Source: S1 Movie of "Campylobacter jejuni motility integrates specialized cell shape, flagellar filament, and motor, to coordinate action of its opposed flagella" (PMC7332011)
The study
C. jejuni normally builds one flagellum at each pole. The authors fluorescently label the flagellar filaments and film living cells by high-speed microscopy, to ask how a cell with two opposed flagella swims.

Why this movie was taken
It is part of the basic description of labelled cells in liquid Mueller-Hinton broth, filmed faster than the study's other swimming movies. The strain is most likely EJC28, which the paper calls WT: it carries flaA S397C, a cysteine change in the major flagellin that lets a maleimide dye bind the filament. Filaments are labelled with DyLight 488 (green) and cell bodies with the membrane stain FM 4-64 (red); overlap looks yellow. Single panel, fluorescence, 100x objective. The caption gives 1600 frames per second, about 0.6 ms per frame, for 0.14 s; a clock in ms is printed at the top. Field 8.1 x 6.0 µm; no scale bar seen in the frames supplied.

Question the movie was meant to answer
Can the movement of single flagellar filaments be followed in live cells, and if they rotate, how fast?

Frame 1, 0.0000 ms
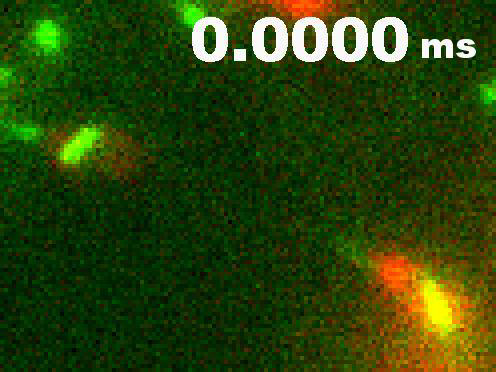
Each C. jejuni cell is a small helical rod that drives itself with a rotary motor at each pole. Ions flowing through the stators turn the rotor, and a flexible hook passes that torque to a helical filament built mainly of FlaA. With opposed flagella, both filaments pushing outward would work against each other, so the cell must somehow coordinate them; in some other polar flagellates, a filament can wrap back around the body. Here the dye-bearing cysteine makes the filament itself visible. At about 0.6 ms per frame, a filament turning at 100 Hz would advance roughly 20° between frames, so its rotation could be followed rather than blurred.

At time zero, one cell's membrane stain marks a body about 1–1.5 µm long in view. A bright filament segment overlaps one end of it, and a fainter filament signal extends beyond the other pole, consistent with a flagellum at each end. In a second, dimmer cell, a short filament segment lies obliquely across the body, as one visible stretch of a wrapped helix would, although a filament merely passing above or below would look similar. The isolated filament spots probably are stretches of helices crossing the focal plane. Whether any filament is rotating cannot be told from one frame.

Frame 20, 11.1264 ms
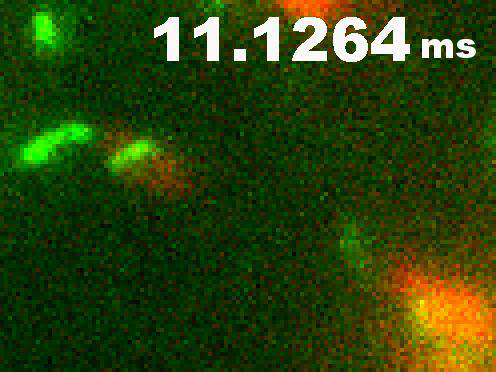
The dimmer cell is swimming with one filament trailing and another wound around its body, and both are turning. In 11 ms the cell advances roughly 0.8–0.9 µm, about 75 µm/s, with the unwrapped filament behind it. This filament changes curvature and then regains its raised-arch form after about 7–8 ms, implying roughly 130 Hz.

On the body, the oblique segment moves to one edge, fades, reappears at the opposite edge and crosses again in about 10–11 ms, nearer 95 Hz. It travels with the cell throughout, so a filament merely passing above or below is now unlikely. Probably it is anchored at the leading pole, where wrapping would let it thrust in the same direction as the trailing one. The attachment is not visible, and body counter-rotation may contribute to the apparent rates.

The dark gap before the trailing filament probably holds the unlabelled hook and FlaA-poor filament base. The brighter cell's outer filament also cycles, in about 9 ms, as its body blurs out of focus.

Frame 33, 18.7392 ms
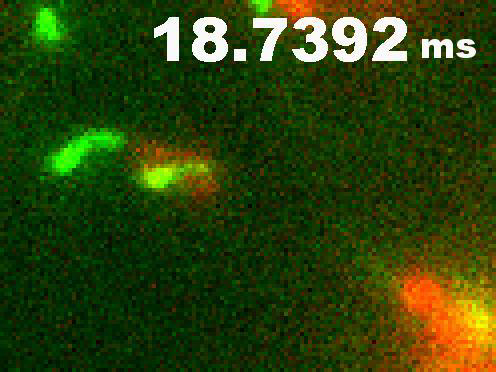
The dimmer cell's two filaments now look like propellers pushing the same way, because bends run rearward along both. In the trailing filament, a crest forms near the body and moves away from it, followed by a trough. The arch returns within about 7 ms, so the rate near 130–140 Hz holds.

The wrapped filament's signal fades from one side of the body, reappears on the other near the leading pole, and slips toward the rear pole while the cell advances about 0.45 µm (about 60 µm/s). This supports wrapping as the way opposed flagella avoid a tug-of-war, though the leading-pole attachment is still unseen.

The wrapped helix has not quite completed a turn, so it again lags the trailing one. Body counter-rotation should offset both equally if they turn in the same sense; the lag therefore probably reflects greater drag on the wrapped filament beside the cell surface.

The brighter cell's outer filament shrinks to a spot and fades as its helix leaves focus.

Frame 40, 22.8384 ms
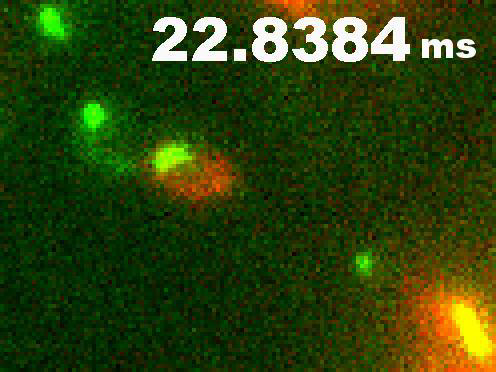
Both filaments of the dimmer cell keep turning at steady but different rates while thrusting the same way. The trailing one makes about half a turn in 4 ms: its arch sharpens, the crest withdraws rearward into a bright spot, and a faint trough replaces it next to the body, as expected near 130 Hz. The wrapped strand sweeps from one edge of the body across to the other, about 10 ms after its last crossing, so its rate stays near 95–100 Hz. This repeat makes the lag more convincing, and it probably still reflects extra drag beside the cell surface. The cell advances about 0.3 µm (roughly 75 µm/s), with no pause or reversal.

The brighter cell's outer filament comes back as a short streak and narrows to a spot, so its earlier fading was part of a turn. On this cell's blurred body, an oblique segment brightens sharply, perhaps a second wrapped filament coming into focus, though its attachment is unseen.

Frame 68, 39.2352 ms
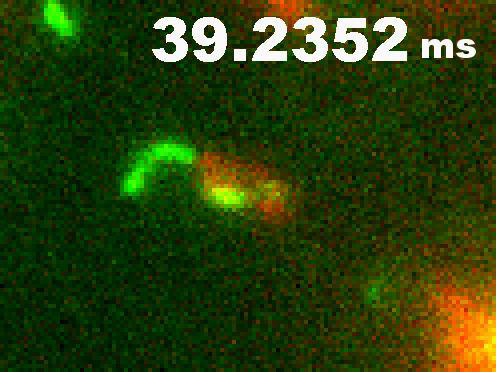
The dimmer cell swims on without a pause or reversal, covering about 0.8–0.9 µm in 16 ms (roughly 50–55 µm/s), and its two filaments now turn at similar rates. The trailing filament forms an arch at about 28 ms, carries the crest rearward, passes through a trough and re-forms the arch by 39 ms. The wrapped strand goes from one body edge obliquely across to the other and back in about the same time, so both turn at roughly 95–100 Hz.

The trailing filament has therefore slowed from about 130 Hz: its last two turns took about 9 and 11 ms, against 7–8 ms before. It keeps the lead it had gained over the wrapped filament, but the lead has almost stopped growing. The trailing motor probably varies in load or torque, so drag beside the body cannot be the only thing setting the difference.

A second, fainter stretch now shows near the leading pole, as expected if the wrapped helix starts there, though its base is still unseen.

The brighter cell's outer filament recurs about every 8 ms, while its body segment shrinks and vanishes, then signal returns. A nearby isolated filament only reorients slowly, so it is probably undriven, perhaps shed.

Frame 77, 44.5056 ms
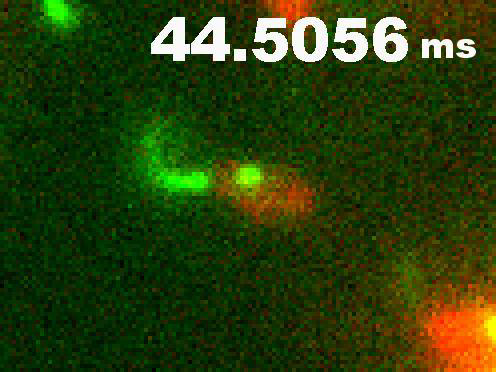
The dimmer cell keeps both motors turning, and its trailing filament again gains slightly on the wrapped one: in 5.3 ms the trailing filament makes about 0.6 turn (near 115 Hz) and the wrapped one about half a turn (near 100 Hz). The cell advances about 0.35–0.4 µm (roughly 70 µm/s) without reversing. The trailing filament's arch flattens into an oblique streak, its crest moves rearward into a bright spot where the helix probably runs along the viewing axis, and a trough replaces it beside the body.

The wrapped strand first joins its bright stretch at one body edge to the fainter one near the leading pole, supporting a single continuous helix. It then crosses obliquely to the opposite edge while slipping rearward relative to the body. That rearward travel matches the trailing filament's, so both should push the cell forward. The difference in rates is too small to establish from half a turn, but its direction is the one seen at the start.

The brighter cell's outer filament fades and returns only faintly. The isolated filament shows no comparable cycle, as expected without a motor.

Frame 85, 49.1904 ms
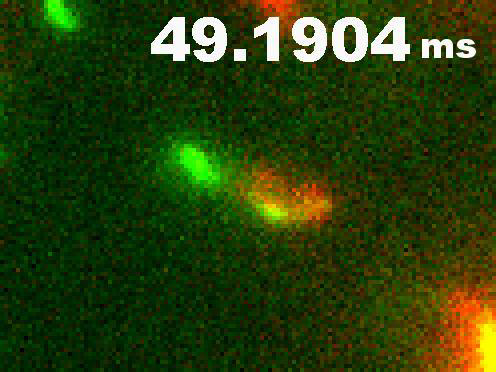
The dimmer cell keeps thrusting forward with both filaments, advancing about 0.3 µm in 4.7 ms (roughly 65–70 µm/s). Its trailing filament passes from a trough beside the body, through a nearly straight stage, to a full arch by about 47 ms, then to an oblique streak as the crest moves rearward.

The wrapped filament's bright stretch fades from one body edge by about 47 ms, while signal appears on the opposite edge close to the leading pole. That signal then lengthens and its brightest part slips rearward, as expected if the motor at the leading pole, still unresolved, feeds each bend back along the body.

The arch has returned about 8 ms after the one near 39 ms, roughly 120 Hz, whereas the wrapped strand's change of edge came 9–10 ms after its last, nearer 100 Hz, and it makes only about 0.4 turn in this interval against the trailing filament's 0.6. The trailing filament has sped up again and its lead is growing, perhaps because drag beside the body holds the wrapped one back.

The brighter cell's outer filament shrinks to a spot and fades, continuing its cycle.

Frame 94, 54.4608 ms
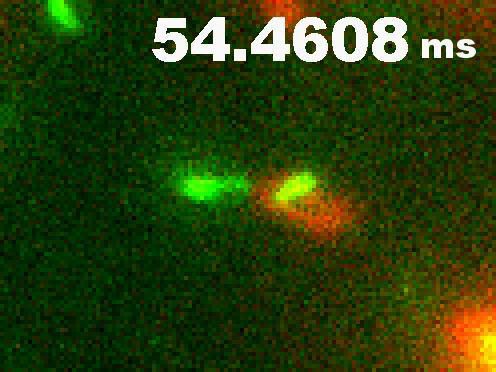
The dimmer cell keeps both motors driving it forward, advancing about 0.3–0.35 µm in 5.3 ms (roughly 60–65 µm/s) without a pause. The trailing filament's oblique streak withdraws rearward into a bright spot while a trough forms beside the body. By about 54 ms that trough has given way to a nearly straight stage.

The wrapped strand gathers at one body edge, then crosses obliquely to the other between about 51 and 54 ms. While crossing, it stays joined to a fainter stretch curving toward the leading pole, which strengthens the case for one continuous helix anchored there. The crossing is sharp in this direction, whereas the return is faint, probably because it passes over the body face farther from focus.

This crossing comes about 11–12 ms after the last one near 41 ms (roughly 87 Hz). The strand is still stretched across the body at 54 ms, whereas at 44.5 ms it had already shrunk to a spot, so 10 ms was not enough for a full turn. The trailing filament has meanwhile gone past the trough it showed at 44.5 ms. The lag is therefore real over this turn, though drag remains only a likely cause. The membrane outline also tilts.

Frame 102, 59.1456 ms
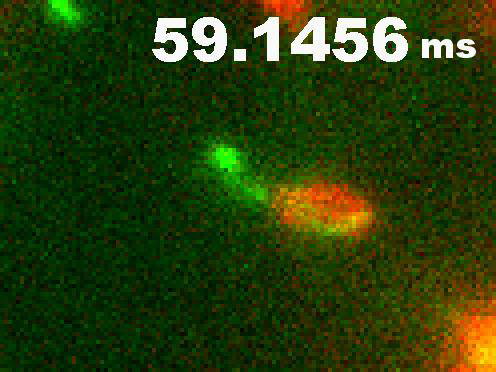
The dimmer cell keeps both filaments pushing it forward, advancing about 0.3 µm in 4.7 ms (roughly 65 µm/s), with no reversal. The trailing filament bends from nearly straight into a full arch by about 56–57 ms; its crest then travels rearward and shrinks to a spot, leaving a faint oblique stretch back to the body.

The wrapped strand shortens to a spot near the rear pole and vanishes by about 58.5 ms, while signal appears on the opposite edge at the leading pole and extends rearward. The same handover happened near 47 ms, so this turn took 11–12 ms (roughly 87 Hz). The trailing arch took about 9–9.5 ms to return (105–110 Hz), so the wrapped filament has fallen further behind.

As the arch passes, the body's long axis swings by about 25–30°, tilted most near 56 ms and least near 60 ms. This wobble probably reflects off-axis forces from a turning filament, or the helical body rolling.

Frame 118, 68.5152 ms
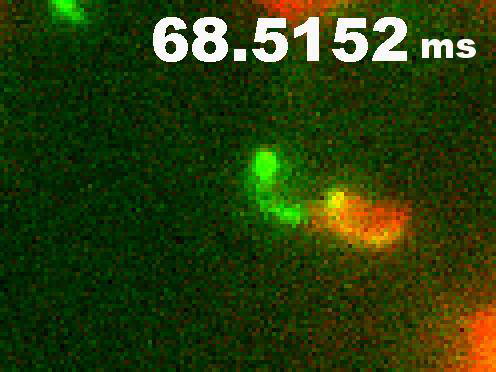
Both motors of the dimmer cell keep driving it forward, about 0.6 µm in 9.4 ms (roughly 65 µm/s), and the trailing filament again turns faster than the wrapped one. The trailing filament goes through a trough, a straight stage and a full arch near 65 ms. Its crest then withdraws rearward and a deep trough re-forms, so it has gone past its starting phase (roughly 115–120 Hz). The wrapped strand crosses obliquely, then shrinks to a spot near the rear pole as signal returns near the leading pole. That spot had already vanished at this stage of the last turn, so the wrapped strand is just short of a full turn (about 95–100 Hz). Body counter-rotation is shared, so the motors themselves probably run at different speeds.

The body axis tilts most near 64 ms, about 8 ms after its last maximum and again while the trailing arch builds. The wrapped strand took about 10 ms between its crossings, so the wobble keeps time with the trailing filament rather than the wrapped one. That favours off-axis force from the trailing filament over body roll, which should be slower. The isolated filament barely changes.

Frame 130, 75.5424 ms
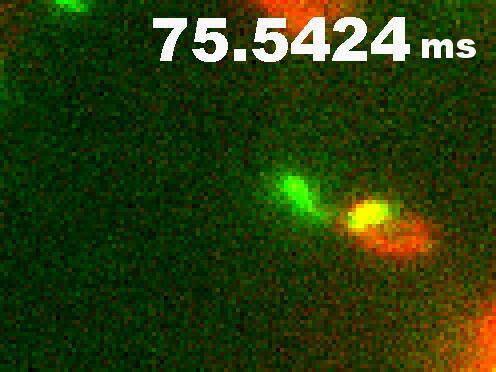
The dimmer cell keeps both motors pushing it forward, advancing about 0.45 µm in 7 ms (roughly 65 µm/s), with the wrapped filament still wound around its body. The trailing filament passes from a deep trough through a nearly straight stage to a full arch by about 73 ms. This is 8 ms after its previous arch (about 120 Hz), and by 75.5 ms the arch has become an oblique streak.

The wrapped strand lengthens along one body edge, then crosses toward the rear pole by 75.5 ms, about 10 ms after its last crossing (about 100 Hz). It keeps the same slant while crossing, so it probably turns as a fairly rigid screw of fixed handedness rather than flexing or changing helical form.

The body again tilts most near 74 ms. Arch and crossing now nearly coincide, so this tilt alone could belong to either filament. Since the start, however, each tilt maximum has come within about 2.5 ms of a trailing arch, while the wrapped strand has fallen more than a turn behind. The wobble therefore follows the trailing filament, probably through an off-axis force at the rear pole.

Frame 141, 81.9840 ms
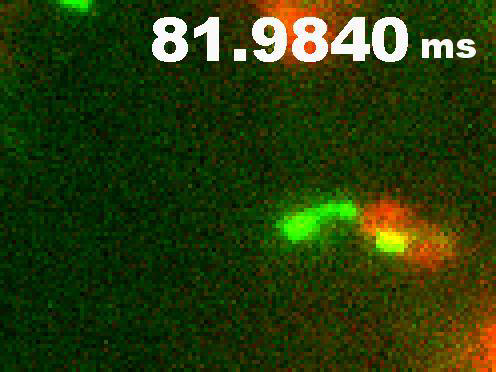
The dimmer cell keeps both filaments pushing it forward, but they are drifting out of step, so their motors are not phase-locked. The trailing filament deepens into an open trough with a hooked far end by about 78 ms, straightens by 79.6 ms, and is building its next arch at 82 ms. Its arches near 57, 65 and 73 ms are about 8 ms apart (roughly 120 Hz).

The wrapped strand shrinks to a spot near the rear pole and is gone by 79.6 ms, as signal spreads along the opposite edge toward the leading pole. This handover also occurred near 58.5 ms, two turns earlier (about 95 Hz). Then it followed the trailing arch by about 2 ms; now it follows the last one by 6–7 ms. Body rotation is shared, so this drift reflects a real lag.

If both helices are left-handed, as this study's TIRF movie reports, rearward bends on both mean that both turn counterclockwise seen from behind the cell. The leading filament doubles back at its flexible hook, so both motors can run in the same sense, counterclockwise seen from outside each pole, as modelled for wrapped Helicobacter suis (PMC6158295). Wrapping thus lets two like-turning motors cooperate. The cell advances about 0.3 µm (roughly 50 µm/s), with no reversal.

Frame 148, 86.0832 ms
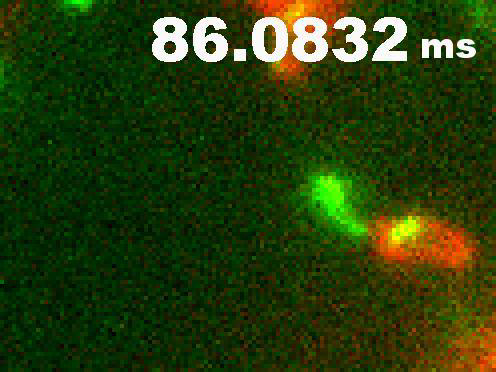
The dimmer cell keeps both motors driving it forward, advancing roughly 0.25 µm in 4.1 ms (about 60 µm/s), while its trailing filament goes on gaining slowly on the wrapped one. The trailing filament's arch is fullest at about 83–84 ms, then its crest condenses into a bright spot and the filament becomes a steep streak. The wrapped strand, joined at first to a fainter stretch toward the leading pole, crosses obliquely at about 83.5–85 ms and shortens at the opposite edge.

The last two turns took the trailing filament about 18.5 ms (roughly 107 Hz) and the wrapped one about 20.5 ms (roughly 97 Hz). Around 63–65 ms the crossing came about 2 ms before the arch; now the two nearly coincide. The lag per turn is therefore small here, but it keeps adding in the same direction, which a fixed phase would not allow.

The body's tilt relaxes by about 20° as the arch passes, again in step with the trailing filament.

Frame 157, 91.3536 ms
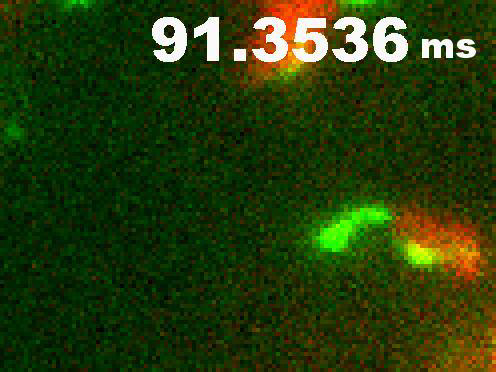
The wrapped filament of the dimmer cell now shows both of its crossings as the motors go on driving the cell forward, about 0.3–0.35 µm in 5.3 ms (roughly 65 µm/s). The bright stretch shrinks to a spot near the rear pole while signal spreads along the opposite edge toward the leading pole. By about 90 ms this signal forms one unbroken curve from near the leading pole, along that edge and obliquely back across the body. This is the clearest sign yet of a single helix. It slants opposite to the sharp crossing, as expected for the other side of a helix of fixed handedness; which side faces the lens is unknown.

The trailing filament passes through a hooked trough and a straight stage to a new arch. Both filaments return to similar stages after about 9–10 ms (roughly 100–110 Hz), so a single turn is too short to show the lag that builds up over many. The body tilts again as the arch forms, continuing its wobble.

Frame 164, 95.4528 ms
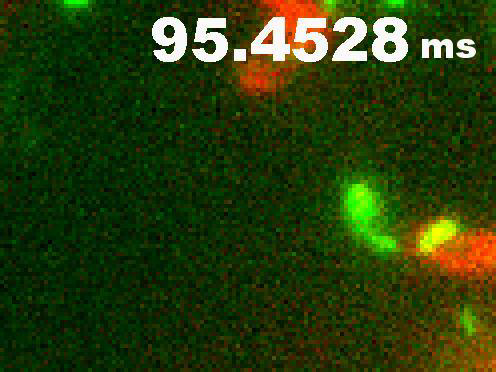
Both motors of the dimmer cell keep driving it forward, and its two filaments repeat the previous turn closely. The trailing filament's arch is fullest at about 92.5 ms, its crest then shifts rearward, and a trough opens beside the body by 95.5 ms. The wrapped filament, joined at first to a fainter stretch toward the leading pole, crosses obliquely at about 93–94 ms and shortens at the opposite edge. The arch recurs after about 9 ms and the crossing after 9–10 ms (roughly 100–113 Hz), with the arch now about 1 ms ahead. Around 63–65 ms the crossing led by about 2 ms, so the trailing filament has since overtaken it; single turns can match closely, but the motors are not phase-locked.

The cell advances about 0.27 µm (roughly 65 µm/s), or some 0.6 µm per turn; this is probably less than the helical pitch, as expected for a propeller slipping in liquid. Its body tilt relaxes by about 15°, repeating the wobble. Its leading pole now leaves view, so that attachment stays unresolved.

A short filament stretch appears beside an out-of-focus neighbour, probably its own flagellum.

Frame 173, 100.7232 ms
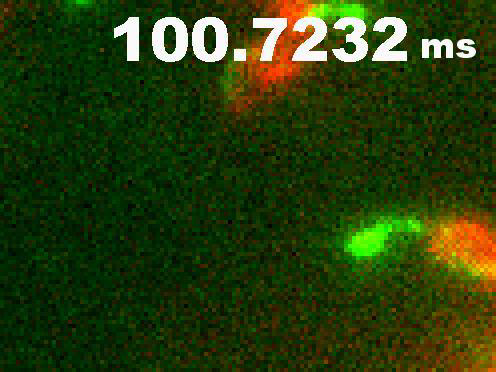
The dimmer cell's two motors keep turning their filaments through the same sequence, driving the cell forward about 0.27 µm in 5.3 ms (roughly 50 µm/s). The trailing filament's hooked trough near 97 ms gives way to a nearly straight stage by 98.4–99 ms, and a new arch begins beside the body. The wrapped strand shrinks to a spot near the rear pole and fades by about 99.5 ms, then signal returns on the opposite edge. Compared with the same stages near 79.6 ms, two turns took about 19 ms for the trailing filament and 20 ms for the wrapped one (both roughly 100–105 Hz). That lag alone would be hard to establish, but since about 10 ms the trailing filament has made ten turns and the wrapped one fewer than nine. The body tilts again as these stages pass, continuing the wobble.

The short filament beside the nearby out-of-focus neighbour shrinks and vanishes within 2 ms, probably by rotating out of focus. Another cell's body swings and elongates in view as filament signal appears faintly along one edge and brightly at the other, perhaps another wrapped filament, though its path across the body is unclear.

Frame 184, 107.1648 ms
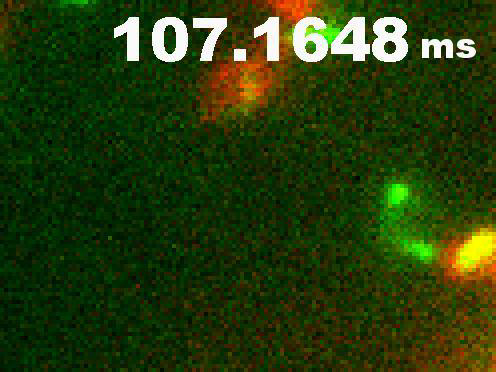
Both motors of the dimmer cell carry their filaments through most of another turn, with the trailing filament again gaining. Its arch is fullest at about 102 ms, then the crest condenses to a spot and a hooked trough opens by 107 ms. Both stages recur after about 9.5–10 ms (100–105 Hz). The wrapped strand brightens at one body edge near the rear pole, then extends obliquely across at about 104–106 ms, roughly 10–11 ms after its last crossing (90–100 Hz). The arch now leads by 2–3 ms rather than 1 ms. Each timing is uncertain by about 1 ms, but the shift has the same direction as the slip over earlier turns. The visible rear advances about 0.25 µm (roughly 40 µm/s), but its wobble makes this slower value unreliable.

The neighbouring out-of-focus cell is also swimming: one end advances about 0.5 µm while faint filament signal passes from one edge to mid-body, slipping rearward. This strengthens the case for a second wrapped filament, although its helix is not resolved.

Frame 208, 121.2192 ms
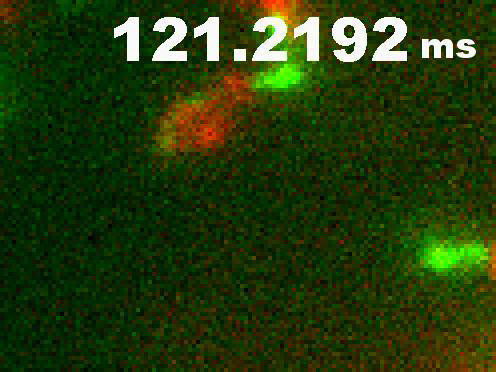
Two cells now appear to swim in the same arrangement, one flagellum trailing and the other wrapped. Behind the rear pole of the neighbouring out-of-focus cell, a bright filament stretch changes from streak to arc to steep segment and back to a streak in roughly 7 ms. This stretch travels with the body, which advances about 0.9 µm in 14 ms (roughly 60 µm/s), so it is probably that cell's trailing flagellum, though another cell close behind leaves some doubt. Faint filament signal also lines one body edge toward the leading pole from about 116 ms, supporting a wrapped flagellum there.

The dimmer cell keeps advancing at about 50–65 µm/s as it leaves view. Its trailing filament passes from hooked trough through a full arch near 114 ms to another hooked trough just before 119 ms, taking about 11 ms (roughly 90 Hz). That is slightly slower than before, perhaps reflecting motor or load fluctuation. Its wrapped strand slips out of view with the body, so the two rates can no longer be compared.

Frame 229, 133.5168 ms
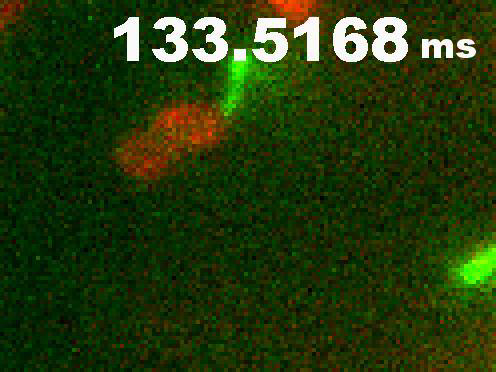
The neighbouring cell swims with one flagellum trailing and probably the other wrapped, advancing about 0.6 µm in 12 ms (roughly 50 µm/s) without reversing. Its filament stays at the rear pole as the body pulls away from the cell behind, which largely removes my earlier doubt about ownership. An arch near 123 ms becomes a steep segment, then a hooked streak, and re-forms by 131 ms. Arch and steep stage both recur after about 8 ms (roughly 120 Hz).

Faint signal on this cell's body passes from one edge to the other near the leading pole, then slips rearward until about 129 ms, supporting a wrapped filament. It was last at this stage near 107–108 ms, so one turn probably takes about 20 ms (roughly 50 Hz). That is less than half the trailing rate, as expected if the wrapped filament meets more drag beside the body, though the signal is weak and out of focus. The body rocks by some 15° over the same 8 ms as the trailing filament, so this cell also wobbles in step with it.

The first cell's departing trailing filament shows its hooked trough again about 10 ms after the last (near 100 Hz), so the recent 90 Hz was no lasting slowdown.

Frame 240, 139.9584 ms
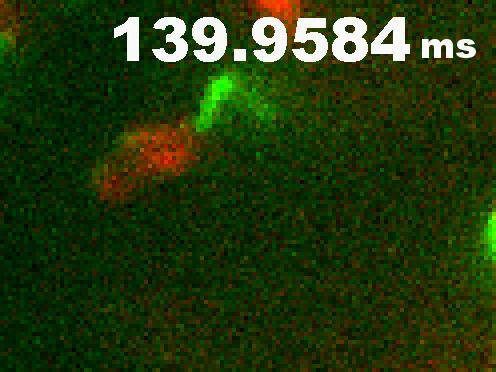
The neighbouring cell's rear motor drives its trailing filament through most of another turn, and the cell swims on, about 0.45–0.5 µm in 6.4 ms (roughly 70–75 µm/s), without reversing. From a steep segment, the filament hooks into a trough by about 135–136 ms, then re-forms an arch by 139–140 ms. This is the third arch since 123 ms, at intervals of about 8–8.5 ms (close to 120 Hz).

The bright bend that marks the trough recedes about 0.4 µm from the body in 3.5 ms. Most of that is the cell moving ahead; the bend itself drifts rearward only about 0.15 µm and also sideways. The helical wave still outruns the cell's advance, as expected for a propeller slipping as it pushes liquid back.

The body rocks by roughly 20–25°, steepest near 137–138 ms, then relaxes, so the wobble recurs with filament rotation. From about 137 ms, faint filament signal returns along one body edge near the leading pole and slips rearward. It was last there near 118–119 ms, about 19–20 ms earlier, so this probable wrapped filament again fits roughly 50 Hz. Its attachment is not resolved.

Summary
Each *C. jejuni* cell probably swims with both polar motors pushing the same way: one filament trails and the opposed one wraps back around the body. The dimmer cell already showed an oblique strand on its body at 0 ms. By about 11 ms that strand was cycling from edge to edge while the other filament turned behind. Bends ran rearward along both, so both should thrust forward. The cell travelled about 6.1 µm by 95 ms (roughly 65 µm/s) before leaving view. At about 90 ms the wrapped filament showed as one continuous curve reaching nearly to the leading pole, although its attachment was never resolved.

From about 107 ms a neighbouring cell swam with a trailing filament and probably a wrapped one, at 50–75 µm/s until 140 ms. Neither cell reversed, paused or unwrapped its filament, so the movie shows steady propulsion but not how wrapping starts or how direction switches.

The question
Yes, clearly, for following filaments; for speed, the answer is good over many turns and rough for single ones. Single filaments rotate at about 100 Hz. The dimmer cell's trailing filament passes from trough (44.5 ms) to oblique streak (75.5 ms) to opening trough (95.5 ms), stages of a cycle repeated every 7–11 ms. Twelve turns from about 5 to 113 ms average about 110 Hz. The wrapped strand averages about 95 Hz over eight turns (9 to 93 ms), and the neighbour's trailing filament about 120 Hz over two turns, ending with the arch at 140 ms.

About 16 frames per turn rule out aliasing. These are rates in the liquid; motor speed relative to the body also includes unmeasured body counter-rotation. The printed clock implies about 1700 frames per second; at 1600, rates fall by 6%.

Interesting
1. The wrapped filament turns more slowly. Between about 10 and 99 ms the dimmer cell's trailing filament made ten turns and its wrapped one fewer than nine, so the motors are not phase-locked. I am confident of this, because the slip exceeds a whole turn and body rotation is shared. In two out-of-focus cells the gap looks larger: body signal returns about every 20 ms (roughly 50 Hz), against 8–9 ms for the outer filament. I am less sure there, having two turns or so each. More drag beside the body is the likely cause, as models of wrapped *Helicobacter suis* flagella predict (PMC6158295). Tracks of many cells at different viscosities would test it.

2. The body rocks by roughly 15–30° once per turn of the trailing filament. In the dimmer cell, eleven tilt maxima from 3 to 91 ms each fell within about 2.5 ms of a trailing arch, and did not keep time with the wrapped strand. I am fairly sure of that match, but the cause, probably off-axis force at the rear pole, is a guess, and a faster component near 150 Hz is unexplained. Comparing straight-bodied and single-flagellum mutants, with body roll tracked by a surface marker, would separate the causes.

3. A dark gap often separates the body from the trailing filament (44.5 and 95.5 ms). It could be the unlabelled hook plus a base poor in labelled FlaA. I am unsure, since focus and projection also matter. Cysteine-labelled FlaB or hook protein in a second dye would show what fills it.

